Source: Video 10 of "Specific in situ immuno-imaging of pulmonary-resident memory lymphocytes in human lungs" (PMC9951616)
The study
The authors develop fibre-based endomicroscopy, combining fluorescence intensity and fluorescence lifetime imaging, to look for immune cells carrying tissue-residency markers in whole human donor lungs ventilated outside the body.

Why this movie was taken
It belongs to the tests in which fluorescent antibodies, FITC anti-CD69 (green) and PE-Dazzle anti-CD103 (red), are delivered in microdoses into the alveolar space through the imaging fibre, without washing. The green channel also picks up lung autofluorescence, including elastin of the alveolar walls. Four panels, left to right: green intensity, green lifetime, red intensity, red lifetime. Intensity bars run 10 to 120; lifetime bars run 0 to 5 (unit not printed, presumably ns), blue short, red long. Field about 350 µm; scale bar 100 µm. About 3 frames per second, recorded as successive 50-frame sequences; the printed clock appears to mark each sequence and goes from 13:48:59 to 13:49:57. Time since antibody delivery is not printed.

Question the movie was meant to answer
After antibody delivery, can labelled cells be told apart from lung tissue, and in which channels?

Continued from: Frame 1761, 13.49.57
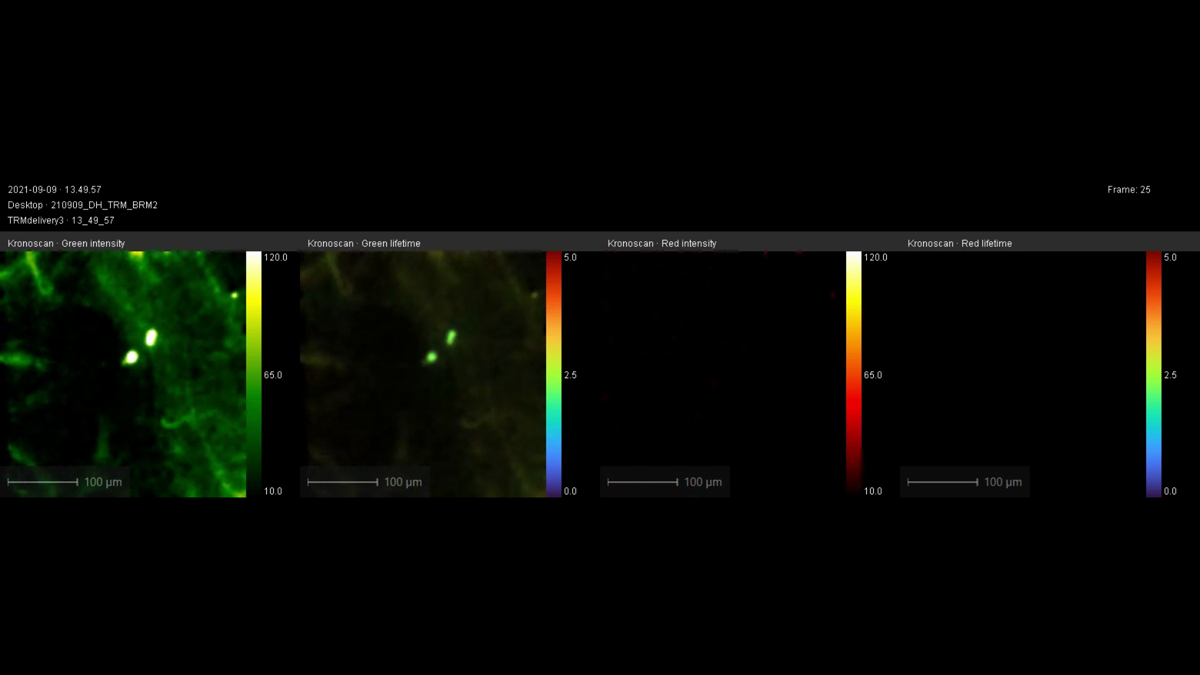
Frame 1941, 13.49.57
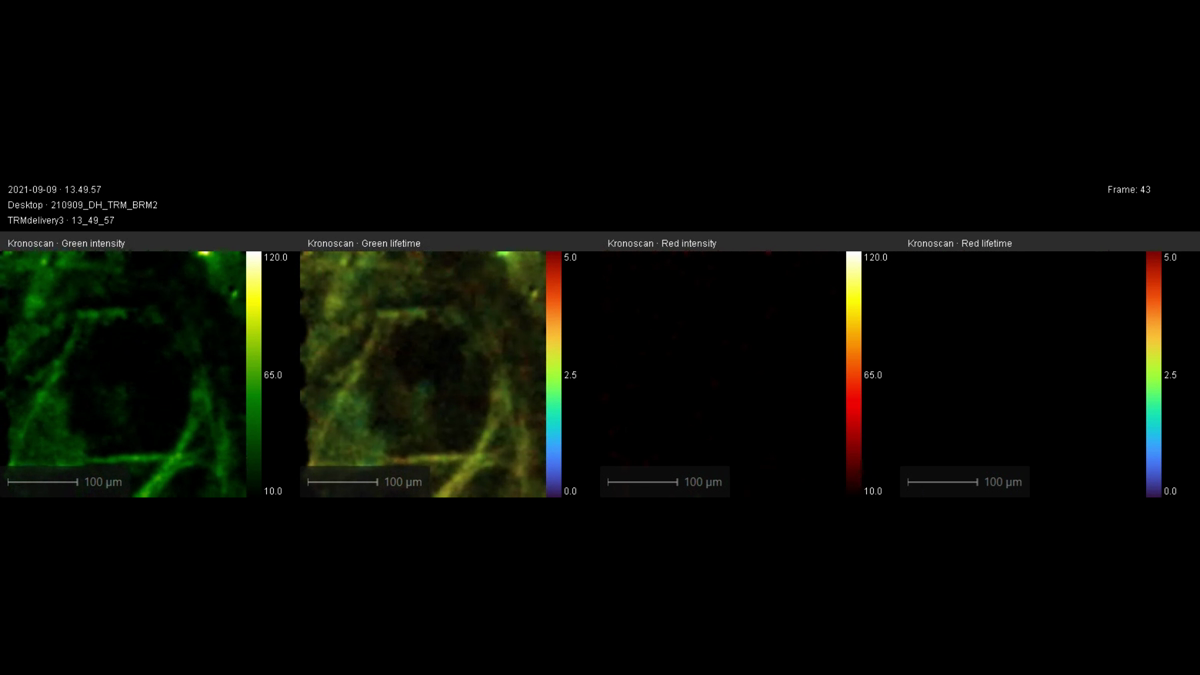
The alveolar wall slides on, mostly at about 8–15 µm per step with one brief surge to 25–30 µm before slowing, and brings a nearly complete alveolar outline into view. Strands enclose a dark, probable airspace about 170–200 µm across, a typical human alveolus width, so this is probably one alveolus or its mouth, where elastin is known to concentrate. Its rim first appears as a faint arch and ends as a more angular frame; stretch between wall junctions or a change of focus could do this.

The two large bodies move with their patch of wall to the field edge, still about 35–40 µm apart until cut off, which supports attachment. A momentary CD103-channel speck over them there is too brief to revive dual labelling.

As they leave, the lifetime panel brightens everywhere, as rescaling would produce. The strands read about 2.8, but a face-on patch inside the frame reads about 2.35. Similar short-lived face-on patches are present in the recording made before antibody delivery, so wall with less elastin explains this without any FITC film. The rim is nearly absent from the CD103 channel, confirming it as tissue background.

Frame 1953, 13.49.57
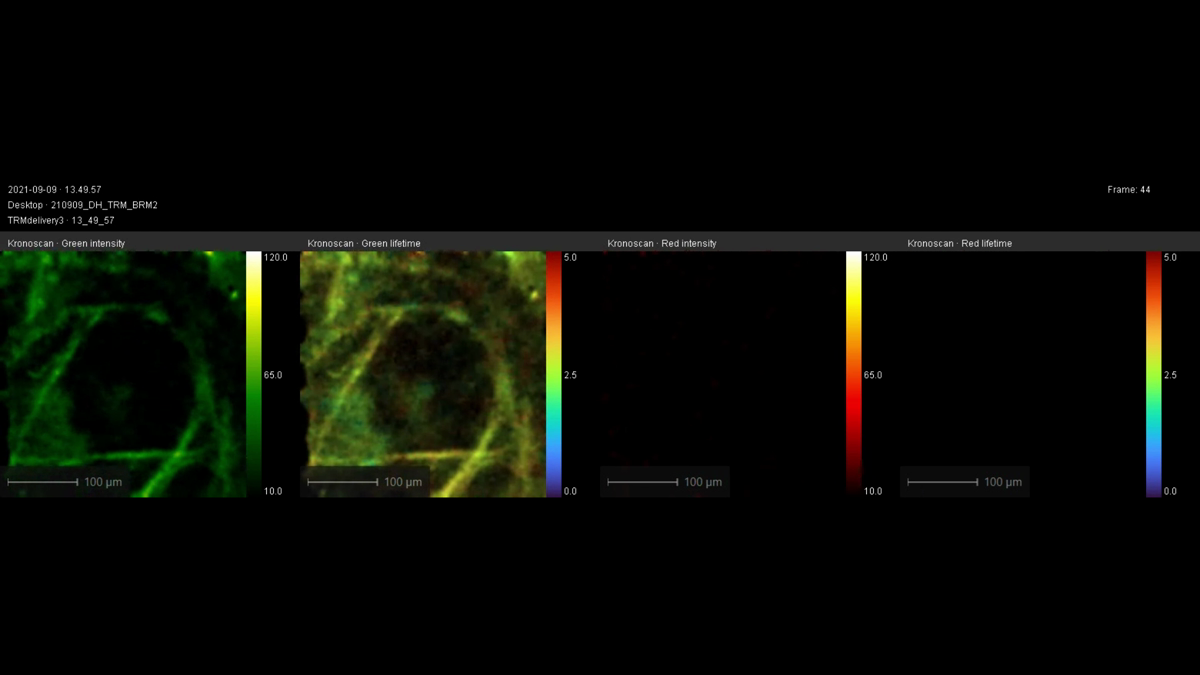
The alveolar wall has nearly stopped sliding, but its outline is still reshaping. The lower septal junction shifts only about 3–5 µm and the upper cross-strand about 8–10 µm, while the steep side strand straightens and now meets the cross-strand some 30–40 µm further along. The opposite rim rounds into a clearer curve, closing the outline more fully around the dark, probable airspace. Local stretch of the elastin-rich mouth would do this, as would tilt or focus bringing a different part of the strand into view; two frames cannot decide.

The last sliver of a bright body leaves the field edge, and the lifetime panel brightens again, supporting rescaling. The face-on patch keeps its shorter lifetime, near 2.4 against about 2.8 in the strands, and a faint, similarly short-lived spot holds its place in the airspace. Deeper, elastin-poor wall could give both; antibody-containing fluid is possible but not needed. With the CD103 channel essentially empty, no labelled cell is evident here.

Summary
Elastin-reinforced alveolar walls share the FITC anti-CD69 channel with any bound antibody, so tissue and candidate cells must be separated by brightness, shape and lifetime. At 13.48.59, elastin-rich septa dominate, with lifetimes around 2.8. The walls then slide rapidly against the fibre and fold into a bright junctional sheet (frame 78), exposing compact, shorter-lived bodies. At 13.49.19, septa open and partly close around a dark, probable airspace, while a compact CD103-channel body is carried out of view (frames 13–18). At 13.49.41, motion falls to a slow creep, and two very bright bodies ride with the wall. At 13.49.57, they are carried out of the field, and septa outline a probable alveolus about 170–200 µm across. Ventilation, tissue relaxation or fibre movement could drive these shifts. No cell crawling is evident; changes in brightness mostly fit focus or overlap rather than antibody binding.

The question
Partly. Compact bodies can be told apart from lung tissue, but the movie does not prove that they are labelled cells. In the anti-CD69 channel, intensity alone is ambiguous because folded elastin also saturates at wall lifetime (13.48.59, frame 78). Lifetime helps: compact bodies mostly read 2.3–2.6, and two read about 2.1–2.2, against 2.8 in the wall (13.49.41, frame 37). The authors' recording from about two minutes earlier, before delivery, shows similar walls but almost no saturated spots shorter than about 2.6, so FITC probably contributes, though that field may simply have held fewer macrophages. In their recording of a double-labelled cell in another session, the green lifetime is 1.9–2.4. The CD103 channel gives cleaner contrast because walls contribute little, and its lifetime panel isolates one compact body near 3.3–3.7 (13.49.19, frame 13). Its lifetime does not identify it: labelled cells in a dish read 1.7–2.3, the labelled cell in tissue 2.4–3.9, and bright tissue before delivery 2.8–3.6. No convincing dual-labelled cell persists, since the best overlap separated. Without isotype controls, autofluorescent macrophages, Fc binding and antibody clumps remain possible.

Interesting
First, the clearest CD103-channel bodies lack a distinct anti-CD69 partner. They could be CD103-bearing cells with little CD69, or with CD69 signal hidden by tissue, but PE-Dazzle clumps are equally plausible. Even true double labelling need not mean a T cell, since tissue-resident human lung NK cells can carry CD69 and CD103 (PMC6710242). Confidence is low. Isotype-PE-Dazzle delivery and staining of biopsies from the imaged site for CD3, CD56, CD69 and CD103 would test this.

Second, short-lived bright bodies often occur in pairs or groups and keep their spacing as tissue moves. They may be wall-attached macrophages; in mice, some alveolar macrophages are sessile (PMC12890529). Attachment is moderately likely, cell identity uncertain. Imaging the same site before delivery, gentle lavage and CD206 or CD169 staining would help.

Third, a face-on patch within the final alveolar outline reads about 2.4, shorter than its bordering strands (13.49.57, frame 44). Similar patches are present before delivery, so less elastin or more cellular wall is the simpler explanation and a FITC film is not needed. Matching lifetimes to elastin and collagen maps would test this.

